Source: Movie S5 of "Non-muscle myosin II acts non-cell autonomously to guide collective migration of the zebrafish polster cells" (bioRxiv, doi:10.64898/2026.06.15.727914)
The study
Polster cells (anterior axial mesendoderm) migrate as a group towards the animal pole during zebrafish gastrulation. The authors inhibit NMII in whole embryos, in the polster or in single cells, and test its role in cell movement and orientation.

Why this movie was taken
It is part of describing where NMII sits inside migrating polster cells, with no inhibitor. Polster cells from Tg(actb2:myl12.1-EGFP) embryos expressing Lifeact-mCherry were transplanted into the shield of unlabelled wild-type hosts and imaged live by confocal microscopy at 28°C, with embryos mounted at 60% epiboly. Left panel: Myl12.1-GFP (NMII regulatory light chain, green) and Lifeact-mCherry (F-actin, magenta). Right panel: Myl12.1-GFP alone in a false-colour intensity scale, apparently dark purple (low) to yellow (high). Unlabelled host cells would appear dark. The file opens with a title card; a white arrowhead was added by the authors. The clock is in seconds, reading 100 s in the last frame; the frame interval is not stated. Scale bar 5 µm. The animal pole direction is not marked in the frames seen.

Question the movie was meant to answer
How is NMII distributed within a migrating polster cell, and does this change over time?

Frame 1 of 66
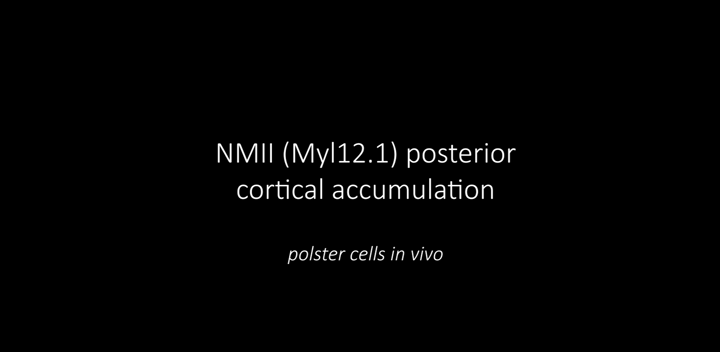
Polster cells lead the anterior axial mesendoderm, crawling as a cohesive group from the embryonic organizer (the shield) towards the animal pole during zebrafish gastrulation. Earlier work shows that they advance with actin-rich protrusions at the front while keeping cadherin contacts with their neighbours. NMII is the motor that pulls actin filaments past one another. In many migrating cells, phosphorylation of its regulatory light chain, often through Rho and ROCK, promotes filament assembly and contraction, and cortical NMII at the rear can retract the back of the cell, drive cortical flow and restrict protrusions to the front.

Here Myl12.1-GFP reports where the light chain, and so probably NMII, gathers, while Lifeact-mCherry marks F-actin in both protrusions and cortex. The labelled cells sit among unlabelled hosts, so one cell's cortex can be told apart from its neighbours'. The reporter shows location and amount, not phosphorylation or force, and no inhibitor is used.

No cell is visible yet. The title card gives the authors' conclusion, that NMII accumulates at the posterior cortex in vivo. The coming frames must show whether that enrichment is stable or comes in pulses, and whether it coincides with rear retraction.

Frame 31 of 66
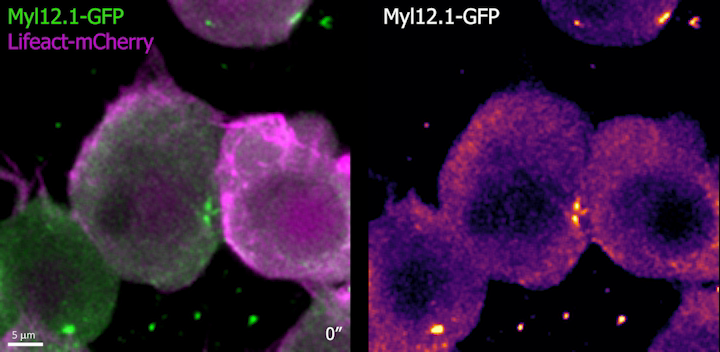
At the start of the recording, the polster cells hold most of their NMII light chain in the cytoplasm, probably as a reserve that can be recruited to the cortex. In the cell with the pointed, F-actin-rich protrusion, Myl12.1 is grainy throughout the cytoplasm and low in the nucleus. It is slightly raised along one flank near the front and patchily at the rear edge, so there is no clear posterior accumulation yet. The protrusion itself is rich in Lifeact but poor in Myl12.1, as expected if actin polymerization rather than contraction extends it. I take this end as the front, since the animal pole is unmarked.

The neighbouring cell carries a rounded bulge with a weak actin rim and dense actin at its base, possibly a bleb. The brightest Myl12.1 foci sit where these two cells touch. They could be junctional NMII, but similar spots in the unlabelled space between donor cells make aggregates or debris equally plausible.

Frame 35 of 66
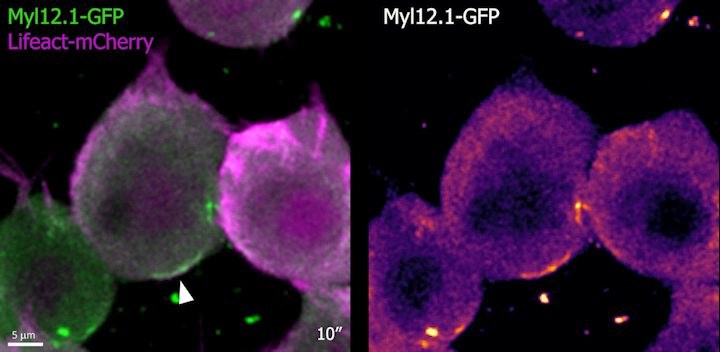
The pointed cell has recruited NMII to its rear cortex within 10 s, as a thin Myl12.1 arc opposite the F-actin-rich protrusion, where there was only patchy signal before. This is too fast for new protein synthesis. Light chain already in the cell has probably assembled into filaments on cortical actin, perhaps under Rho/ROCK control, or been carried there by cortical flow; a small focal shift could add to the effect. Lifeact overlaps the arc, so motor and actin are together there. The rear outline has become smoother and advanced by about 1 µm, which fits local contraction, although force is not measured. The protrusion stays poor in Myl12.1 as its base broadens.

The lower neighbour on the other flank starts a fainter Myl12.1 line along its own rear edge. The actin-bright neighbour shows no clear rise at its rear, but its rounded bulge has become a pointed extension containing an actin-rich spike, so if it was a bleb, actin has probably repopulated it. The contact foci persist but have dimmed and rearranged.

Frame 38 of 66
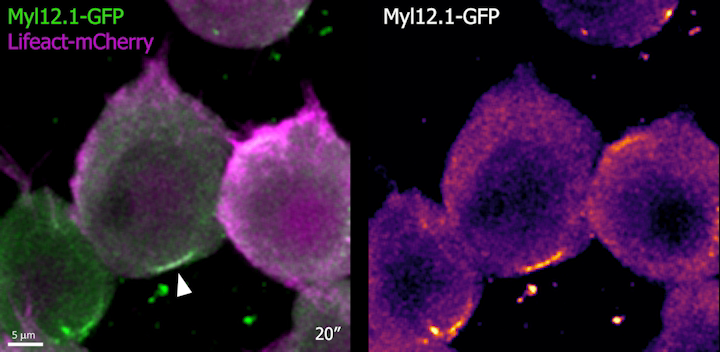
The pointed cell is building up its rear NMII, which makes brief focal drift a less likely explanation for the arc. Over these 10 s the Myl12.1 band has brightened and become more continuous on the same stretch of cortex, and Lifeact there has risen to about 1.6 times the nearby cytoplasm, so the actin network thickens together with its motor. That edge has also flattened and moved forward by a little under a micrometre. Continued filament assembly, or concentration of filaments as the actin network contracts, would explain all of this and probably pulls the rear in. The opposite protrusion persists.

The lower neighbour's Myl12.1 line has strengthened into a clear arc along its rear edge, beside its bright spot, so rear recruitment is not unique to one cell.

The actin-bright neighbour differs: its Myl12.1 gathers in a short arc within the dense actin at the base of its extension, perhaps restraining the cortex there. Actin now rims the extension, consistent with bleb repopulation. The contact foci have nearly gone, arguing against a stable junctional pool in this plane.

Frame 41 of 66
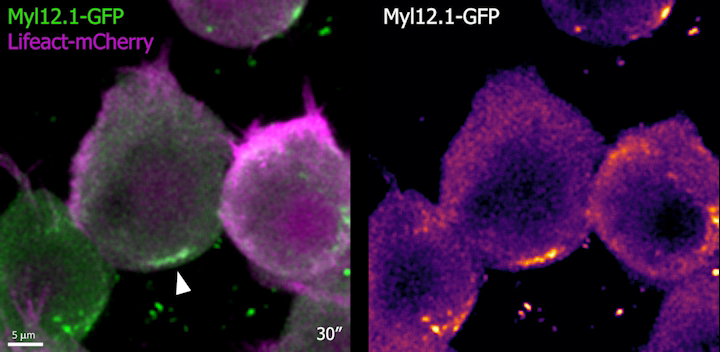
The pointed cell sustains its rear NMII for another 10 s and concentrates it, as the thin Myl12.1 line thickens and gathers into brighter clumps. Such coarsening is expected if the motor filaments draw actin together, and Lifeact stays enriched in the band, though continued recruitment would also brighten it. The rear edge advances by just under a micrometre. A dim rim of cytoplasm now lies outside the band, and the rear outline is more rounded than flat. Perhaps the contracting network is pulling slightly inward from the membrane, or a sloping cortex has shifted in the plane. At the front, cytoplasm has filled a broader, blunter protrusion whose Lifeact-rich spike persists; rear contraction could help push it forward, but this is not shown.

NMII does not behave the same way in its neighbours. The lower one's rear arc has broken into separate foci, perhaps clustering or partly disassembling. In the actin-bright cell, the arc at the base of the extension has spread into a wider patch as F-actin thickens around the broadened extension, without a clear loss of total Myl12.1, so any restraint there may continue in a more diffuse form. This cell also gains bright Myl12.1 foci on its far flank.

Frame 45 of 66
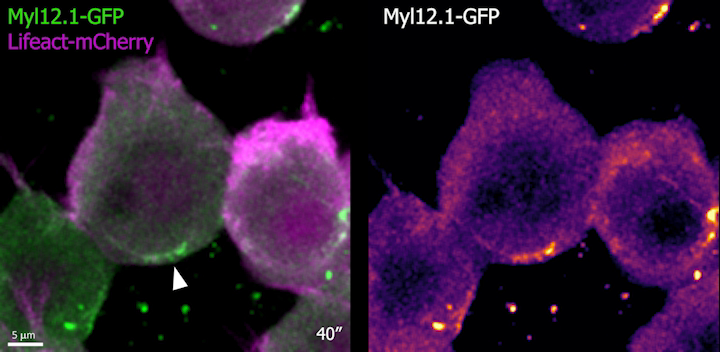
The pointed cell is starting to disperse its rear NMII while its body shifts forward. Over these 10 s most of the Myl12.1 band dims and breaks up, leaving one bright clump at one end, angled into the cytoplasm, and its Lifeact line fades too. Filaments are probably disassembling faster than they are replaced, as the remaining motors draw actin into that clump, though part of the band could have left the plane. A faint Myl12.1 line now continues from the band towards the lower neighbour, just inside the cell edge, perhaps cortex drawn inward.

The rear edge has advanced a little under 1 µm, and the front has swelled into a rounded lobe beside the Lifeact spike by about a micrometre. Pressure from rear contraction could help fill it, but the timing alone cannot prove this.

Other cells are at different stages. The lower neighbour has fewer foci but keeps its bright spot and a thin line along the rear edge. The actin-bright cell strengthens the Myl12.1 foci on its far flank, and the cell ahead lengthens the bright patch on its rear-side margin. NMII enrichment therefore looks unsynchronized between cells.

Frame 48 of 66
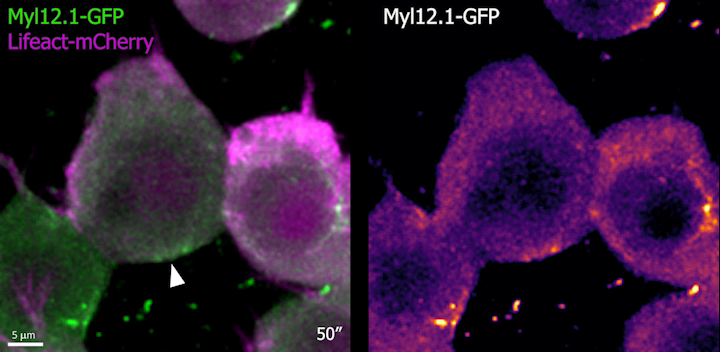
The pointed cell has let its first rear NMII accumulation fall to roughly 40% of its peak. Within 10 s the clump has dissolved and the Myl12.1 band has thinned to a weak, patchy line on the rear cortex, about as strong as when it first appeared; the faint line inside the edge has gone, and Lifeact no longer marks a distinct band. The nearby cytoplasmic signal holds steady, so bleaching cannot explain the loss. Filaments have probably disassembled back into the cytoplasmic pool, perhaps as light-chain phosphatase outweighs Rho/ROCK, though a focal shift could contribute. A rise and fall within 50 s suggests a pulse rather than a fixed rear cap, although it has not fully cleared. The rear edge moves only about 0.3 µm but does not slip back, so the cell keeps its earlier advance, while the front lobe broadens only slightly.

Other cells remain out of step. The cell ahead keeps its bright marginal patch. The actin-bright cell keeps dense frontal F-actin, and its far-flank Myl12.1 foci remain bright, joined to a thin curved line towards its rear; whether this line is its own cortex or an overlapping neighbour's is unclear.

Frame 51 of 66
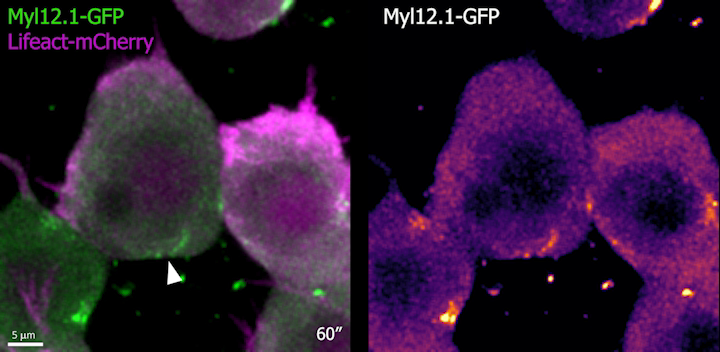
The pointed cell is recruiting NMII at its rear again before the first accumulation has fully cleared. Myl12.1 now forms a short oblique band running from the rear edge into the cytoplasm, near where the earlier clump lay, and the total at the rear has risen modestly. Its return at the same pole favours repeated pulses; fluctuation of one pulse in and out of the focal plane remains possible.

A rounded corner of dim cytoplasm lies outside the band and bulges slightly backward. Perhaps contracting cortex has pulled away from the membrane there, as in a small bleb, though an obliquely cut cortical fold would look similar. The rest of the rear edge moves forward by only about 0.3 µm, while the front rounds up without clearly advancing.

The lower neighbour's rear focus has grown into a larger cluster. In the actin-bright cell the curved line has gone and the far-flank foci have dimmed, while a faint Myl12.1 line starts on the rear of its near flank and F-actin stays dense in front. A Myl12.1 focus also brightens where this cell touches the pointed cell.

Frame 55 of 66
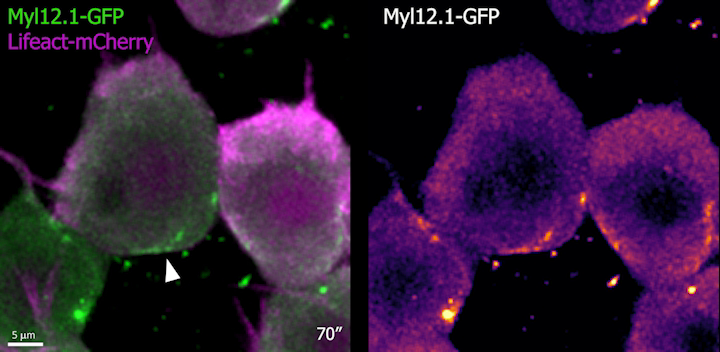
The pointed cell's second round of rear NMII recruitment is spreading along its cortex. Within 10 s Myl12.1 forms a longer line flush with the rear edge, while the oblique band shrinks to a focus just inside it. New filaments have probably assembled on cortical actin as the inward part disassembled or was drawn back to the edge; if the dim corner was a bleb, its cortex may be re-forming, though a tilting fold would look similar. Unlike the first band, this line carries little extra Lifeact so far. The rear edge advances by roughly half a micrometre, and the front flattens and broadens with small Lifeact spikes but gains little ground.

The actin-bright cell now carries NMII lines on both flanks of its rear half, behind its F-actin-rich front; the near-flank line has strengthened, and the other curves towards the rear along this cell's own outline, so the earlier curved line was probably its own cortex. The focus where this cell touches the pointed cell brightens further, so contact NMII may also fluctuate. The lower neighbour's cluster has compacted.

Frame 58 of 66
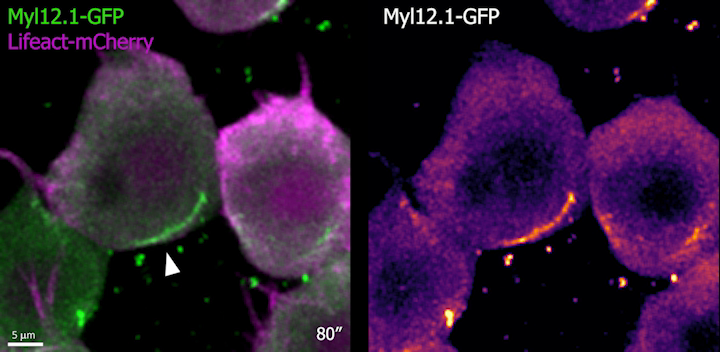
The pointed cell's second pulse of rear NMII now exceeds the first: within 10 s the separate foci have been replaced by one continuous Myl12.1 arc, spanning the rear and curving up the flank towards the actin-bright cell. Filament assembly along the cortex, together with contraction that gathers existing foci, probably built it. Lifeact is raised along the arc only to about 1.3 times the nearby cytoplasm, less than in the first band, so the motor has gathered with less extra F-actin this time. The rear edge advances about 1.5 µm, its largest 10 s step so far, and the front roughly one micrometre, so rear NMII accumulation accompanies forward movement, though causation is untested.

The arc's flank end lies a couple of micrometres inside the cell, near where the contact focus was. That focus was therefore probably the pointed cell's own cortex, not fluctuating junctional NMII. The dim cytoplasm outside the arc again suggests cortex pulling away from the membrane, or an obliquely cut surface.

The actin-bright cell also draws its rear in and rounds it. One flank's NMII line has become an oblique inward band, while its front stays F-actin-rich. The lower neighbour's cluster shrinks, so timing still differs between cells.

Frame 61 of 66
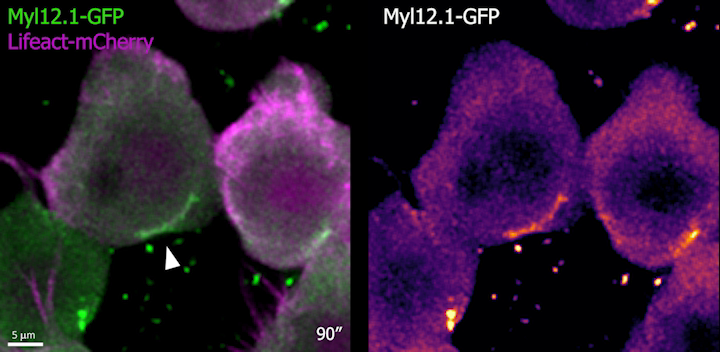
The pointed cell's second NMII pulse has passed its peak and is starting to come apart: the Myl12.1 arc is dimmer, shorter and straighter after 10 s, so filament loss now probably exceeds assembly. The rear edge still advances by just under a micrometre, while the front barely moves. The rear corner outside the arc has filled with more dim cytoplasm, and the arc's flank end lies farther from the cell edge. This strengthens the idea that contracting cortex has detached from the membrane there, as in a small rear bleb, although an obliquely cut cortex could still mimic it.

The actin-bright cell pushes a new lobe several micrometres forward, with dense F-actin at its base and a weak actin rim on one side, resembling its earlier bulge. Its rear draws in by about a micrometre as NMII brightens along one rear flank. Contraction-driven pressure could therefore inflate a bleb, but actin polymerization may contribute. The lower neighbour's cluster brightens again as two foci.

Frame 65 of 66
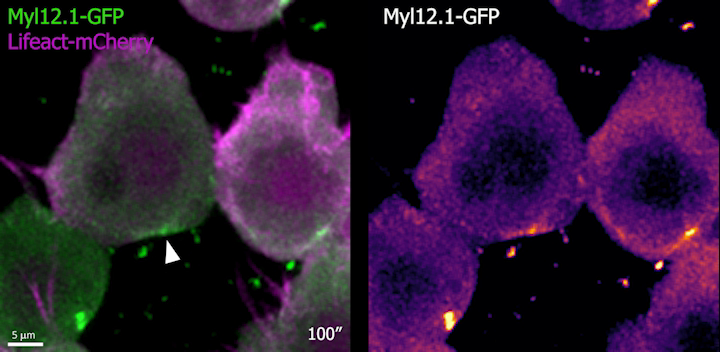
The pointed cell keeps losing rear NMII, to a little over a third of the second peak. Within 10 s the inward arc has gone, leaving a shorter, patchy Myl12.1 line flush with the rear edge and no distinct Lifeact line. The cytoplasmic signal largely persists, so filaments have probably disassembled back into that pool. If the dim corner was a bleb, its old cortex has dissolved and NMII has joined the new one, though a focal shift could look similar. The rear and the front both barely advance, so forward movement slows as the accumulation fades. Two rises within 100 s support recurrent rear recruitment rather than a fixed cap.

The actin-bright cell now rims part of its new lobe with Lifeact, while a dense actin line persists inside where the lobe began. This is what a bleb rebuilding its cortex before the old one is dismantled would show. Its front and rear both advance by about a micrometre as rear-flank NMII compacts into a focus, with a fainter line along the other flank. The lower neighbour's two foci have merged.

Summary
Polster cells keep much of their NMII light chain in the cytoplasm and repeatedly recruit it to the rear cortex, while the thin, F-actin-rich tips at the opposite end stay poor in it. In the pointed cell, Myl12.1 formed a rear arc by 10 s, peaked near 30 s and fell to about 40% of that peak at 50 s. It rose again from 60 s, peaked near 80 s as a longer arc and fell to a little over a third of this second peak by 100 s, so neither accumulation cleared fully. Assembly and disassembly of filaments from the cytoplasmic pool probably explain this speed, helped by contraction that gathers them. F-actin rose clearly with the first band (about 1.6 times cytoplasm) but less with the second (about 1.3), despite more Myl12.1.

Between 20 and 100 s the rear advanced roughly 5 µm and the front roughly 4 µm. The rear moved fastest, about 1.5 µm in 10 s, as the second arc formed, and slowest, 0.3 µm or less, at 40–60 s and 90–100 s when NMII was low or fading. The lower neighbour's nucleus moved only about 1 µm in that direction over the whole movie, so whole-field drift does not explain it. Rear contraction is a plausible contributor but not a proven driver. The actin-bright cell gathered NMII at its front at 20 s, on its far flank at 30–50 s and along its rear flanks from 70 s, then extended a new lobe.

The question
Partly answered. NMII is distributed through the cytoplasm, low in the nucleus and protrusion tips, and intermittently enriched at the rear cortex. The pointed cell shows this best: the arc at 20–30 s (frames 38 and 41), its partial loss at 50 s (frame 48), renewed recruitment at 60–70 s (frames 51 and 55), its peak at 80 s (frame 58) and its decline by 100 s (frame 65). Rear placement is not exclusive. The actin-bright cell had a front-side arc at 20 s and flank foci from 30 s, and the zone behind its leading edge was 15–45% brighter in Myl12.1 than its rear cytoplasm, so the base of a protrusion need not be poor in NMII. Two rises cannot establish a regular rhythm, and a single plane cannot exclude focal shifts. Calling this end the rear rests on protrusion shape and the direction the cell moved, as the animal pole is unmarked.

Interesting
1. *Cells recruit NMII out of step.* At 40 s the pointed cell's rear band is breaking up while the actin-bright cell's far-flank foci brighten. Each cell may run its own Rho/NMII cycle; in cultured cells, Rho amplification with delayed inhibition by myosin generates local contraction pulses (PMC7710677). The marginal patch in the cell ahead and the bright spot in the lower neighbour persist throughout, so they are weak evidence for pulsing and the spot could be an aggregate. Confidence is moderate for asynchrony, low for its cause. Longer volumetric imaging with a Rho activity sensor would test it.

2. *A front lobe grows beyond an existing actin line.* At 100 s the actin-bright cell has a partly actin-rimmed lobe with a dense line inside it. Mesendoderm progenitors, including prechordal plate cells, form both blebs and actin-rich protrusions (PMC5010735), and rear contraction may inflate a bleb here. Confidence is low to moderate. A membrane marker with fast 3D imaging would show whether membrane leaves the cortex first; local NMII inhibition at the rear should reduce such lobes.

3. *Branched Lifeact-rich structures cross the lower neighbour* from 20 s onward. They arise at the border with a Lifeact-bright cell behind it, and the lower neighbour itself has little Lifeact, so they are probably the rear cell's protrusion lying over or under it, perhaps a route for cell–cell guidance. Confidence is moderate for the owner, low for guidance. Differently coloured donors and 3D imaging would identify the owner; ablating the protrusion would test its influence on NMII placement.

